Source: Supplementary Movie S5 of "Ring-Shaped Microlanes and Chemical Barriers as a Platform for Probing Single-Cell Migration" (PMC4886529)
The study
The authors confine single cultured cancer cells to ring-shaped, fibronectin-coated lanes surrounded by non-adhesive PLL-PEG, film them for up to several days, and measure how they move along the lane, comparing cell lines and drug treatment.

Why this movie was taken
It is the example of drug treatment. One MDA-MB-436 cell (human breast cancer line, mesenchymal in character) treated with 50 nM salinomycin, an anti-cancer drug candidate, is filmed on a ring; no barrier in the lane is mentioned for this movie. Single panel: phase contrast in grey, with the nucleus (Hoechst 33342) in blue. The two white circles are drawn on; their size fits the edges of the lane (20 µm wide, mean radius 50 µm), though the legend does not say so. Images were taken every 10 min with a 10x objective; the printed clock runs from 00:00 to 47:10 h. Scale bar 20 µm.

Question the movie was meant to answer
How does a salinomycin-treated cell move along the ring over time, and how do its shape and position change?

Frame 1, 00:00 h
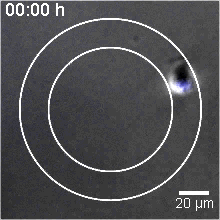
A single mesenchymal breast cancer cell sits on a closed track of fibronectin, and PLL-PEG on both sides denies its integrins a foothold, so it can travel only clockwise or counterclockwise. To crawl, such a cell normally polymerises actin into a lamellipodium at its front, anchors it through integrin adhesions, and uses myosin contraction to pull the nucleus and rear along. Because the ring has no end, any stop or reversal should come from the cell's own loss or switch of polarity rather than from hitting a barrier. Salinomycin is known from other work as an ionophore that exchanges potassium for protons and disturbs mitochondria, but those effects were measured at micromolar doses [PMC4632293], well above the 50 nM used here. The experiment asks whether this low dose changes how long the cell runs, rests or keeps its shape.

At the start the cell is compact and probably only weakly spread: its body is about 20–25 µm long, nearly fills the lane's width, and has the strong bright-and-dark phase contrast of a thick, rounded cell. The Hoechst-labelled nucleus lies toward the clockwise end, and a faint dark fringe at the counterclockwise end may be a thin protrusion. That asymmetry hints at polarity, but one frame cannot show direction or whether the drug causes the rounding. The rest of the lane is empty.

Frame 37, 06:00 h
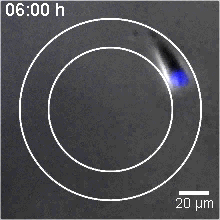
The cell spreads within the first hour and then crawls back and forth, so it is motile but does not hold one direction. By 01:00 it has flattened from its compact start into a spindle with thin extensions at both ends, probably as integrin adhesions form along the fibronectin. The drug therefore did not lock it in the rounded shape.

Its nucleus moves about 20 µm clockwise by 02:00, about 30 µm counterclockwise by 04:00, back clockwise by 05:00 and counterclockwise again by 06:00, ending only about 5 µm from where it began. With no barrier described, protrusions at the two ends are probably competing, each pulling on the nucleus when it gains the stronger grip.

The cell's length varies from roughly 35 to 60 µm, consistent with extension followed by retraction. The nucleus stays toward the clockwise end during travel both ways, so its position does not mark the front or rear. Without an untreated cell, the reversals cannot be credited to salinomycin.

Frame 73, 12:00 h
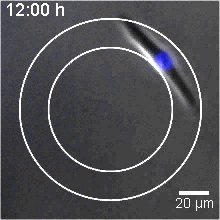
The cell is now in a tug-of-war between its two ends: each time one end lets go, the nucleus shifts toward the other, and the cell as a whole barely advances. The clockwise end retracts by about 06:20, 07:50 and 09:40, and each time the nucleus jumps about 14–16 µm counterclockwise. Between these releases that end sends out a thin process again and the nucleus drifts back clockwise by a similar amount. The cell is shortest, under 40 µm, near 08:00.

The other end then gives way too. At 10:30 the counterclockwise end pulls in by roughly 20 µm within 10 min and turns blunt, and the nucleus slides about 17 µm clockwise by 10:50 while the clockwise process keeps its hold. The released end has regrown to the lane's outer edge by 11:00. These cycles last one to two hours, probably because new adhesions grow under each protrusion and then fail under actomyosin pull.

From 11:00 both ends hold, the cell stays about 80 µm long, and the nucleus creeps about 13 µm back counterclockwise to sit nearly central by 12:00. The straight body, pressed against the inner edge between the tips, fits a cell under tension. Under the drug the cell can still extend, release and contract at either end, but neither end wins; whether salinomycin causes this stalemate cannot be told here.

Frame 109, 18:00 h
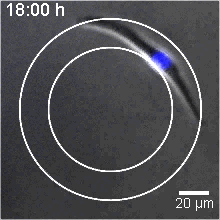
The cell keeps lengthening instead of travelling: it stretches from about 80 to roughly 110 µm, while its nucleus ends within 2 µm of where it was. Most of the growth is at the counterclockwise end, which advances about 25–30 µm along the lane's outer edge, against less than 10 µm at the clockwise end. The stalemate is therefore becoming lopsided, with the counterclockwise protrusion probably adding actin and adhesions faster.

The nucleus does not simply follow that growth. It moves about 10 µm clockwise by 15:00, even as the counterclockwise process lengthens, then drifts back by 18:00. Protrusion and nuclear transport thus look only loosely coupled, probably because the clockwise end still grips and resists the pull. That end weakened briefly around 14:00, when its dark body shortened, but it had extended again by 15:00.

A cell that protrudes but cannot release its rear would elongate like this. Salinomycin may impair rear release, but mesenchymal cells also stretch without drug.

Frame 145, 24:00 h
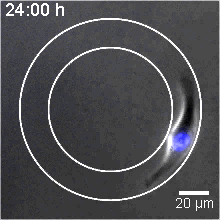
The stalemate breaks: the cell lets go of its counterclockwise end and makes its first sustained run, moving its nucleus about 60 µm clockwise, mostly in the last hour. Until 22:00 the cell stays stretched while its clockwise end, despite a pullback around 20:00, extends about 20 µm and the nucleus shifts only about 10 µm. The long counterclockwise process begins to slip after 22:30 and then collapses by about 70 µm between 22:50 and 23:20. The nucleus moves only about 17 µm during that collapse and covers roughly another 25 µm by 24:00, while the clockwise tip keeps advancing.

This order fits adhesions at the old end failing under stored tension. Because the nucleus lags behind the fast collapse, actomyosin contraction toward the gripping front probably carries the body more than elastic recoil does. The cell shortens from about 130 to 65 µm by 23:40, with its nucleus slightly rounder, consistent with lower tension. By 24:00 the released end has begun to regrow, and the cell is about 75 µm long.

The counterclockwise end's earlier lead therefore did not predict direction. Nor does salinomycin abolish rear release, though it might delay it.

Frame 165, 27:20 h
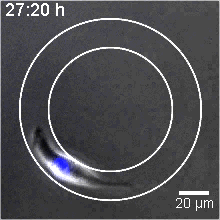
The cell now becomes a persistent clockwise crawler, though its old rear first contests the direction. Until 25:10 both ends protrude, the counterclockwise one regrowing about 35 µm, and the cell stretches to about 135 µm while its nucleus moves only some 10 µm. That process then retracts about 70 µm by 25:40, probably as its adhesions fail under tension.

The nucleus barely moves during that retraction, then travels about 80 µm over the next 100 min. Recoil alone therefore did not carry it, as the lag in the previous release also suggested. More likely, losing the opposing anchor let actomyosin contraction pull the body toward the well-gripped front. The clockwise tip advances throughout, by nearly 90 µm in all, so steady protrusion sets the direction while rear release sets when the nucleus follows.

The rear nearly holds again until 26:30, even as the nucleus moves more than 30 µm, and then releases, leaving a thin trailing tail by 27:20. Under salinomycin this cell can thus still polarise and run through repeated stretch and release.

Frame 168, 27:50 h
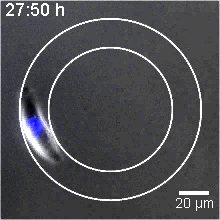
The cell keeps running clockwise and now does so without stalling, because its rear comes away as fast as its front advances. The trailing tail retracts about 25 µm in the first 10 min, then about 15 µm in each of the next two, so the cell shortens from roughly 80 to 50 µm. The early retraction probably reflects failure of the tail's last adhesions; the steadier pace afterwards suggests continuous rear detachment driven by myosin contraction.

The front advances in every frame, by about 25 µm in all, and briefly splays into fine projections at 27:40, which fits an actin-rich leading edge. The nucleus moves about 31 µm, nearly 60 µm/h and most of it after the tail has already shortened, so it again does not simply recoil with the tail.

Front, nucleus and rear are therefore better coupled than in the earlier stretch-and-release cycles. Whatever salinomycin does to this cell, it can still move fast and hold one direction, at least for this interval.

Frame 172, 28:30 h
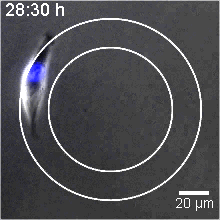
The cell keeps running clockwise, with its front and nucleus moving as one unit, but its rear falls out of step at the end. The front advances about 35–40 µm in 40 min and the nucleus about 35 µm, close to the earlier speed. The gap between them stays near 27 µm, so protrusion and nuclear transport look well coupled, probably through contractile actomyosin.

Until 28:20 the rear follows in ever larger steps and ends up blunt, keeping the cell about 53–59 µm long. By 28:30 a thin process extends 6–8 µm back counterclockwise, and the cell reaches nearly 70 µm. This is probably a small new rear protrusion, though a faint tail missed at 28:20 is possible. The steady rear detachment I described was therefore temporary.

The leading tip reaches 3–4 µm past the drawn outer edge, but the nucleus's path suggests the drawn circles sit about 5–6 µm off the real lane, so the cell need not be leaving the fibronectin.

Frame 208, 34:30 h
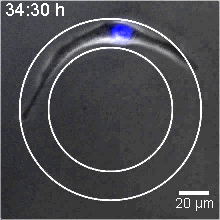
The cell's run ends in another stretched stalemate: its front keeps going after its rear re-anchors. The thin rear process first grows about 7 µm back counterclockwise by 29:10, stretching the cell to roughly 100 µm as the nucleus slows almost to a stop. It then snaps in by about 25 µm within 10 min. The nucleus barely moves during the snap, yet travels about 35 µm over the next 70 min, so losing the rear anchor probably lowers the load rather than throwing the nucleus forward.

From 29:30 the rear holds within several micrometres for five hours. The nucleus slows to a few micrometres per frame by 30:30, creeps about 10 µm more by 32:30 and then only wavers, while the front continues, more slowly, until about 32:30.

The cell thus reaches about 140 µm, more than twice its length at 28:20, and its halo dims as it thins. The long rear process draws toward the lane's inner edge between its anchored ends, consistent with tension. Rising load probably stalls both nuclear transport and protrusion, the nucleus first.

The rear earlier released near 135 µm, yet here it holds for about two hours at similar length, so release probably depends on local adhesion strength and contractility, not length alone. Whether salinomycin strengthens that hold remains untested here.

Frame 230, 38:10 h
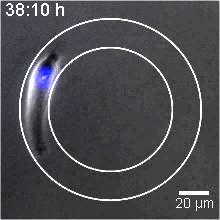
The cell reverses: its old rear becomes the front, and it runs counterclockwise with no barrier to turn it. The stalemate first seems about to break the other way, as the counterclockwise end retracts about 17 µm by 35:10 while the clockwise tip edges onward and the nucleus stays put. That end then regrows and its thin tip thickens, probably as new actin and adhesions build there.

By 36:20 the clockwise process has thinned and started to retract, and the nucleus has moved about 10 µm counterclockwise. It then travels another 55 µm by 38:10, while the new front advances about 25–30 µm and the old front collapses fastest, by nearly 50 µm in the last 40 min. The cell shortens from about 140 to 67 µm and brightens as it thickens.

Renewed protrusion before release suggests a true polarity switch, not just a failed anchor. Partial rear release alone does not commit the cell. This treated cell can run both ways, but salinomycin's role in the switch remains unknown.

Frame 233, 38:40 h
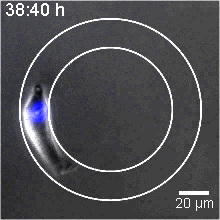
The cell has committed to its new polarity and now runs counterclockwise as a coordinated crawler. Over 30 min its front, nucleus and rear each move about 20–25 µm, and its length stays near 65 µm, so protrusion and rear release are roughly balanced. The nucleus advances at about 47 µm/h, somewhat below the fastest clockwise stretch, with its largest step, about 10 µm, when the rear also lets go most.

The front changes shape as it advances: it narrows to a point at 38:30, then opens by 38:40 into a fan about 13 µm wide with a thin, ruffled edge. This is probably a fresh lamellipodium, built by branched actin. The rear remains a short, narrow tail and does not re-extend.

The nucleus trails nearly 50 µm behind the front, against about 27 µm in the clockwise run, so good coupling does not need a fixed front-to-nucleus spacing. Under salinomycin this cell can still rebuild an efficient run after reversing.

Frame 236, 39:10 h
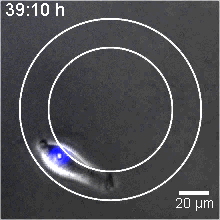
The cell speeds up in its counterclockwise run. The nucleus covers about 33 µm in 30 min, or roughly 65 µm/h, at least as fast as its best clockwise stretch, so this treated cell moves well in either direction.

Front and rear each advance about 33–37 µm, but apparently in alternation. The nucleus and tail take their larger steps by 38:50 and again by 39:10, while the front makes its largest, about 15 µm, between them. This suggests repeated protrusion followed by contraction and rear release, although three steps are few. The lamellipodial fan narrows by 39:00, then a dark band spans about 11 µm across the lane near the leading edge, probably a new ruffle.

The cell shortens slightly to about 60 µm, and its tail shrinks to a small knob. The thick body beside the nucleus bulges past the drawn inner edge, but those circles sit about 6 µm off the track the cell follows, so the nucleus is probably still mid-lane.

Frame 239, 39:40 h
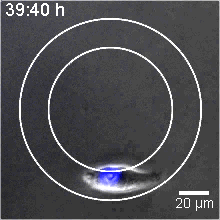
The cell makes its fastest sustained run yet, still counterclockwise: its nucleus covers about 37–40 µm along the lane in 30 min, or nearly 80 µm/h at its best. The nucleus takes steps of roughly 10–15 µm in every frame, the rear lets go 10–15 µm at a time, and the front adds about 10–11 µm each time. The alternation of front and rear I suggested last time does not continue; protrusion and rear release now run in parallel.

Because the body gains on the front, the cell shortens from about 60 to 53 µm and the nucleus closes from roughly 45 to 33 µm behind the tip. The broad front ruffle shrinks by 39:20 into a narrower tip, so contraction probably outpaces actin-driven protrusion slightly.

At 39:30 the nucleus swings about 4 µm toward the inner side and returns by 39:40–39:50. Allowing for the offset of the drawn circles, it probably stays on the lane, so tension in the straightened body may pull it sideways without lifting it off the fibronectin.

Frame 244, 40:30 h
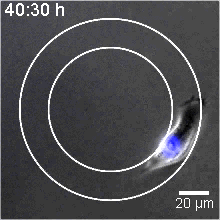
The cell keeps its counterclockwise polarity and stays compact for most of this run, until its rear falls out of step. Through 40:20 front, nucleus and rear advance together by about 9–14 µm per frame, the nucleus at roughly 65 µm/h, and the cell stays 50–53 µm long. The nucleus holds about 33 µm behind the tip, so the contraction gaining on the front that I described last time does not continue; protrusion and rear release are balanced.

By 40:30 the nucleus slows to about 6 µm, the front to about 7 µm, and a thin tail lies slightly behind the previous rear, stretching the cell to about 60 µm. This is probably a small new rear protrusion, though a retraction fibre is possible. A similar change preceded the earlier stalemate, but one frame cannot predict another.

The front meanwhile widens into a dark edge with fine projections, probably lamellipodium and filopodia. They cross the drawn outer edge only by an amount the circles' offset could explain, so they may still be on fibronectin.

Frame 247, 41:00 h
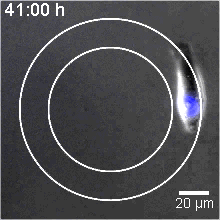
The cell keeps running counterclockwise and escapes the stalemate that its tail hinted at. The tail retracts about 20 µm by 40:40, then the rear advances roughly 10 µm per frame, so the lingering tail was either a retraction fibre or a weak protrusion that never anchored firmly. The cell shortens to about 51–54 µm along the lane, and front and nucleus each advance about 30 µm, the nucleus at nearly 60 µm/h, somewhat slower than its best.

The front's splayed edge narrows to a dark process, and by 41:00 a faint second edge appears beside it, on the inner side, perhaps a competing lamella. The process passes the drawn outer edge by about 5 µm, and the nucleus seems to drift outward. Most of that matches the offset of the drawn circles; the nucleus itself moves outward by only about 3 µm. Any real overshoot is therefore small, and the straight body probably just cuts slightly across the curve.

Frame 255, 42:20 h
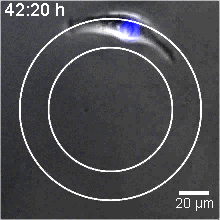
The cell keeps its counterclockwise polarity even though its rear briefly pushes back, so a competing protrusion need not stop a run. Its front advances 6–10 µm per frame throughout, about 65 µm in all. The rear follows until 41:30, then sends a dark process about 10 µm back clockwise by 41:50, stretching the cell from about 50 to 75 µm. As it starts, the nucleus slows to about 6 µm in 10 min, but then recovers. The process retracts about 33 µm by 42:10, probably because its young adhesions yielded to contraction. The rear then holds again, and the cell lengthens to about 67 µm.

This backward growth is real re-protrusion, since a retraction fibre would not extend past where the rear had been. On other one-dimensional lanes too, rearward protrusions barely affect front motion, although long-lasting ones make a reversal more likely [PMC11062138].

The front forks at 41:10, but its inner branch is gone by 41:30 and the outer one leads on, so two leading protrusions competed briefly and one won. By 42:20 the cell bends along the lane and its nucleus stays near mid-lane once the circles' offset is allowed for, so its adhesions probably still follow the fibronectin.

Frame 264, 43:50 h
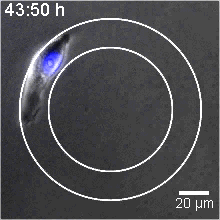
The cell keeps its counterclockwise polarity and rebuilds a broad, flat front. At 42:40 it leads with a narrow dark process; by 42:50 it opens a wide, thin edge toward the inner side, and by 43:00 its whole leading region is spread, probably as a fresh lamellipodium. Though the cell seems to cross from the drawn outer edge onto the lane, its nucleus stays within about 2 µm of mid-lane once the circles' offset is allowed for. It is therefore widening rather than steering back onto fibronectin.

The held rear gives way first, retracting about 20 µm by 42:40 while the nucleus advances only about 10 µm. The nucleus then speeds up to about 60 µm/h between 43:00 and 43:20, before slowing to roughly 20–45 µm/h. The front advances about 20 µm in the last 30 min, somewhat more than the nucleus and rear, so the cell lengthens from about 55 to 62 µm. Its weaker halo and wider body suggest flatter spreading, and firmer adhesion may explain the slowing.

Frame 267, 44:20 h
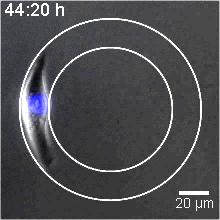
The cell regains speed and keeps its counterclockwise polarity, but its rear lets go only for the first 20 min and then holds. Until 44:10 front, nucleus and rear each move about 9–11 µm per frame and the length stays near 60 µm, so protrusion and rear release are balanced again. The nucleus travels at about 65 µm/h, so the slowing I linked to firmer adhesion was brief.

By 44:20 the front has added about 11 µm more while the rear has hardly moved, drawing out into a tapered point. The nucleus slows to about 8 µm and the cell stretches to roughly 71 µm. This time the rear does not grow backward, so a lasting adhesion there is more likely than a competing protrusion.

The broad leading edge narrows to a blunt process, yet keeps its pace, so fast protrusion here does not need a wide front. The cell bends along the lane, as expected if its adhesions follow the fibronectin.

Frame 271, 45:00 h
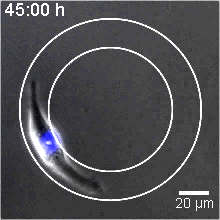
The cell keeps its counterclockwise polarity, but its front now outruns its rear, so the run is turning back into stretching. The tail held at 44:20 does let go, retracting about 15 µm by 44:40; the lasting adhesion I suggested therefore yielded quickly. The rear then stays within a few micrometres for 20 min and thins to a narrow strand, while the front advances about 8 and then 10 µm. The cell lengthens from about 70 to 90 µm, its longest since it reversed.

The nucleus still travels about 28 µm, in uneven steps of roughly 4–9 µm. Its smallest step comes just as the rear stalls, but it then moves about 8 µm with the rear still nearly fixed, so rear grip slows nuclear transport without stopping it. Front actomyosin probably pulls against a taut tail. The nucleus still lies near mid-lane once the circles' offset is allowed for, and the front follows the curve, probably guided by fibronectin adhesions. No competing rear protrusion is evident.

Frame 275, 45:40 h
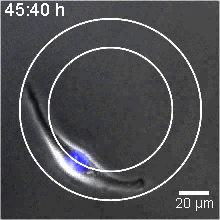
The cell keeps its counterclockwise polarity, but its rear now resists again and it stretches from about 90 to 115 µm. The narrow strand at the rear first retracts roughly 9 µm by 45:10. The rear then grows back about 5 µm by 45:20 and 2–3 µm more by 45:40, as a thicker process lying closer to the outer edge. This is probably a new protrusion with fresh adhesions, since a retraction fibre would not shift sideways and thicken, so the competing rear protrusion absent at 45:00 has now appeared.

The front still advances about 27 µm, remaining on the lane with a blunt, changing tip. The nucleus covers about 25 µm, but in uneven steps: about 8 µm, then only 2–3 µm as the rear regrows, then roughly 10 and 3–4 µm. Tension seems to rise between the anchored ends, because the body straightens across the curve and the nucleus shifts about 6 µm inward from mid-lane. The drawn circles exaggerate this: allowing for their offset, only the inner margin of the nucleus probably reaches the lane's inner edge. The opposing rear thus makes nuclear transport intermittent without reversing it.

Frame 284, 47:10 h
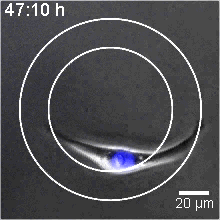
The cell ends the movie still polarised counterclockwise but stretched between two anchored ends, its body drawn inward to the lane's inner edge. Its rear holds until about 46:30 while the front advances, lengthening the cell from about 110 to 125 µm. The rear then retracts about 30 µm by 46:40, yet the nucleus stalls, so release again does not simply recoil the body. The front gains nearly 20 µm from 46:20 to 46:40.

By 47:00 the rear has regrown about 15 µm clockwise, probably as a renewed protrusion, but the nucleus still moves about 17 µm counterclockwise from 46:40 to 47:10. Front traction thus outweighs the rear, whose process thins to a faint strand.

The nucleus keeps shifting inward while both tips remain on or near the lane. It lies wholly inside the drawn inner edge, but those circles sit about 6 µm off the track the cell has followed, so roughly half of it probably overhangs the true edge. The taut body likely spans the curve between its anchored ends, held by actomyosin tension. Under salinomycin this cell alternates stalemates and fast runs both ways; one treated cell cannot show what the drug contributes.

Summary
A single MDA-MB-436 cell on a closed fibronectin lane moves by balancing three processes: protrusion at its ends, adhesion, and pulling of the nucleus and rear, probably by actomyosin. It starts compact, spreads within an hour and shuttles until about 06:00. Its ends then take turns letting go, each release shifting the nucleus toward the other end, until both hold from 11:00. It stretches to about 130 µm while its nucleus makes little net progress (to 22:00).

Collapse of the counterclockwise end starts clockwise travel (22:50–24:00). After another stretch, the cell runs clockwise at up to about 60 µm/h (25:40–28:30). Its rear re-extends, snaps in at 29:20 and re-anchors, and the cell stalls at about 140 µm (30:30–36:00). The old rear regrows before the old front collapses, so the cell reverses without a barrier by 38:10. It then travels about one and a third laps counterclockwise, at up to nearly 80 µm/h, surviving brief rear protrusions. From 45:00 it stretches again, ending with its nucleus drawn to the lane's inner edge.

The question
The movie answers clearly for this cell. It alternates between long, stretched states with little net travel and directed runs in either direction. Its length varies from about 20–25 µm at 00:00 to 140 µm around 32:30, and is mostly 50–65 µm during the fastest runs. The 27:20–28:30 frames show the clockwise run, 35:10–38:10 the reversal, and 38:40–44:20 most of the counterclockwise run.

The movie answers only partly for salinomycin: 50 nM does not abolish spreading, polarity, rear release or fast migration here. Nor are stretching, stalling and reversal specific to the drug. In the study's ring movie without a stated drug (Movie S1), an MDA-MB-436 cell also reverses without a barrier, runs at about 45 µm/h for seven hours and rests stretched to roughly 125 µm for many hours. In other work, MDA-MB-231 cells on lanes switch spontaneously between spread and moving states [PMC11062138]. One cell per condition cannot show whether the drug changes how often or how long.

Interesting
1. Fast rear release and nuclear transport separate. The rear snaps in by about 70 µm by 25:40, 25 µm at 29:20 and 30 µm at 46:40, while the nucleus moves no more than about 8 µm each time. Early on (06:00–11:00), smaller releases shift it at once. Front contractility, rather than elastic recoil, may pull the nucleus in the long cell. I am confident of the timing, less of the mechanism. Test: image myosin and adhesions, then cut the rear by laser with and without ROCK inhibition or LINC disruption.

2. The drawn circles do not mark the real lane late in the movie. Over nearly a full lap (39:20–44:20) the nucleus follows a circle of the lane's own mean radius, but centred about 6 µm away from the drawn ones, so most apparent excursions over PLL-PEG are probably not real. At the end (45:00–47:10) the nucleus does move about 10 µm inward from that path while the tips stay near the lane, which fits a body hanging like a taut cable. Stage drift is my guess for the offset. Test: label fibronectin and paxillin, image in three dimensions, and relax myosin.

3. The cell does not visibly divide in 47 h, and its nuclear outline grows from about 160 µm² (04:00–22:00) to about 225 µm² (29:00–38:00). This could reflect DNA replication, cell-cycle delay or flattening; salinomycin or Hoechst exposure could contribute. The larger outline is measured, though the phase halo hides part of the nucleus in some frames; its cause is open. Test: use a FUCCI reporter and measure nuclear volume, with drug-free and Hoechst-free controls.

